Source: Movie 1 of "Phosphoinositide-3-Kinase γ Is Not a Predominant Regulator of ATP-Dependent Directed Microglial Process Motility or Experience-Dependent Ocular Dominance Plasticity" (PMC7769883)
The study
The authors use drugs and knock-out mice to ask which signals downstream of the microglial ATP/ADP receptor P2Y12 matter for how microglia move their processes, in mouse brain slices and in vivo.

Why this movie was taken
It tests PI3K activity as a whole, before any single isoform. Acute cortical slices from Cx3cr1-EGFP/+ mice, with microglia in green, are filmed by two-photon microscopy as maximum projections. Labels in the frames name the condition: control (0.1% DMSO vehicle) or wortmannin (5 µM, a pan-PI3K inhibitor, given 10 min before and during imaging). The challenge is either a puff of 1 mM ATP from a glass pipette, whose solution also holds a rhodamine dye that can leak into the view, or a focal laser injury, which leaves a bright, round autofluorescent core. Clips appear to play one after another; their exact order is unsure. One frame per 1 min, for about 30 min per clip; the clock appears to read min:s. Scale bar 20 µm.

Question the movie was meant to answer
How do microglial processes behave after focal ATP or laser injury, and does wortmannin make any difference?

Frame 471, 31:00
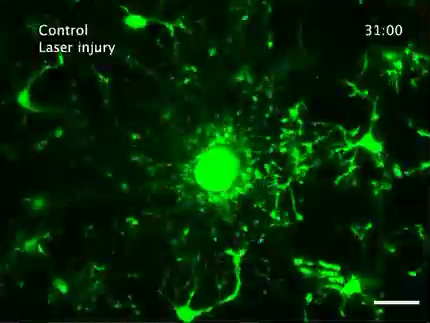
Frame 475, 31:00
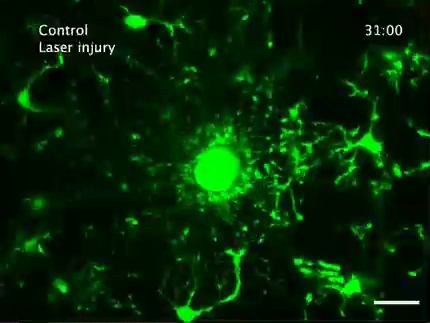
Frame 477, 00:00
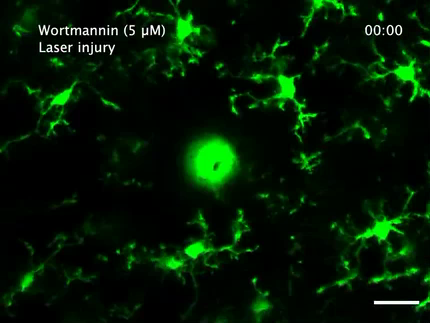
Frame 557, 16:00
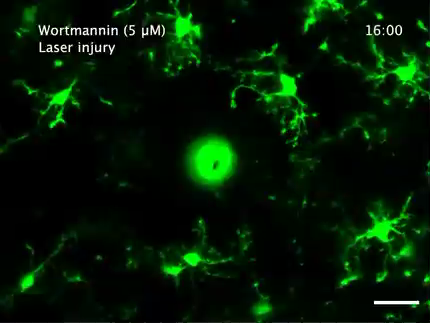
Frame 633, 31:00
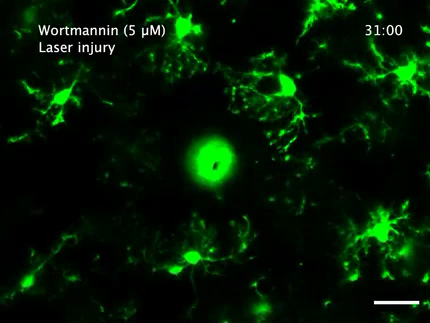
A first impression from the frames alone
PI3K-blocked microglia build a dense, polarised fan of fine processes that hardly advances. Seen: the cell adds many fine, beaded, roughly parallel strands on its lesion-facing side, sparse at 09:00 and dense by 31:00, yet they end well short of the core. The top cell's lesion-facing fringe also thickens. Known: PI3K makes PIP3, which can recruit Rac activators, and microglia use thin filopodia-like and thicker processes under partly different signals. Inference: direction sensing and branch initiation survive, while conversion into a long advancing process fails. This is a separation of steps, not simple paralysis.

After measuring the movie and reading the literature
PI3K-blocked microglia can grow slow, aimed fans
With the enzyme PI3K blocked, 3 of 19 measured microglia (3 of the 6 nearest) grew a one-sided fan of fine branches toward the injury or ATP source, but the fans crept forward slowly and had not arrived after half an hour.

Microglia send processes toward damage, guided by ATP and its receptor P2Y12. The paper blocks PI3K with wortmannin and finds this response greatly reduced. The question is what the blocked cells still do.

Two things limit the answer. Clear one-sided growth toward the target occurs in only 3 of 19 measured cells, or 3 of the 6 within 60 um: 1 of 9 after laser, 2 of 10 after ATP. And an unboxed test of strand direction found no alignment in the laser clip, and alignment in P2Y12 knockouts with ATP, so it cannot serve as independent proof.

The cell the first reader picked is nonetheless real. Upper right of the core, it grows a fan of fine beaded strands on the facing side, gaining 254 um2 net there and losing 63 and 53 um2 on its side and rear. Boxed new strands run near the radial direction, where earlier branches ran across it. Its front first retracts, from 27.4 to 32.1 um from the core centre, then creeps back to 27.5 um at about 0.3 um/min; control fronts move at up to about 1.2 um/min. Video compression sharpens the last frame, but the fan is visible before it. The top cell is weak, the bottom cell loses area facing the core, and the lower-right cell grows on all sides.

The better repeat is the wortmannin ATP clip, not cited by the first reader. Two cells on different sides of the pipette gain area only toward its tip (+143 and +124 um2), and the fans there advance 4 to 10 um without arriving. Boxed strands in both clips converge within about 10 px of the target, but I chose the boxes after seeing the fans.

So these few cells are not paralysed and keep a chosen side. Whether PI3K acts on branch conversion, as the first reader infers, is untested. A slowed normal response is simpler: PI3Kgamma-knockout and IPI-549 cells show similar fans by eye and then arrive. I did not count cells by side in the control or knockout clips, and there is no uninjured wortmannin clip. Incomplete block or other kinase targets may explain what remains.

The authors already report residual motility toward ATP under wortmannin; Figure 1C and 1J show the fans, while the laser response is called abrogated. Slowed microglial responses are known for depolarisation, and sensing without PI3K in other cells (abstracts). What is left as new is small: the fan's form, and one cell after laser injury. Useful next: per-sector tip counts in all slices, longer filming, an unrelated inhibitor.

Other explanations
1. Separation of steps (first reader): PI3K needed to turn a new branch into a long one, not for sensing or initiation. For: many strands, little reach. Against: branches do lengthen in the ATP clip; control ATP cells also show many parallel strands early; tips not counted. About 15%.
2. Unaimed sprouting, with the one-sided cells a chance or geometric subset. For: 1 of 9 laser cells clear, lower-right cell grows on all sides, whole-field laser alignment null. Against: two ATP cells on different sides both gain only toward the tip. About 15%.
3. Focus drift or compression. For: keyframe sharpening, bottom soma shift. Against: fan present before the keyframe, the upper-right soma is stable. About 10%.
4. Weaker lesion or different depth in that slice. Not excluded by one clip; group data in the paper show the slowing in 6 v 6 and 5 v 6 slices. About 5%.
Separate from these: incomplete or unspecific block at 5 uM wortmannin (established knowledge) could be why a response remains; untested.

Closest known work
Nearest opened: PMC7769883 (the source). Same clips; already reports residual motility toward ATP under wortmannin. Left as new: fan shape, and a one-sided slow fan in one cell after laser injury.
Also opened: PMC7798195: depolarisation or calcium-free solution slows but does not abolish microglial process response to laser damage. Same slowed response, different lever; not PI3K.
Not opened: Wu et al. 2007 (via the source): wortmannin blocks the process response to ATP in hippocampal slices; morphology unchecked. PMC2518103 and PMC3969243 (search abstracts): neutrophils and Dictyostelium polarise or sense gradients without PI3K/PIP3 signalling; same principle, other cells. PMC5783715 (search abstract): surveillance and targeted motility differ in mechanism; not PI3K.

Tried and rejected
Whole-field strand alignment in 15 clips as an unbiased test: failed. Gained strands: wortmannin laser 0.01, control laser 0.01, wortmannin ATP 0.19 (CI 0.07-0.30), control ATP 0.17, P2Y12-KO laser 0.15, P2Y12-KO ATP 0.38, IPI-549 laser -0.02, PI3Kgamma-KO laser 0.14, cytochalasin laser -0.02. Whole-image drift: rejected. Final-frame sharpening as whole cause: rejected, kept as exaggerating. First control front used a wrong core position, replaced. Boxed alignment is weak for the top (cos2 0.22) and bottom (0.18) laser cells.

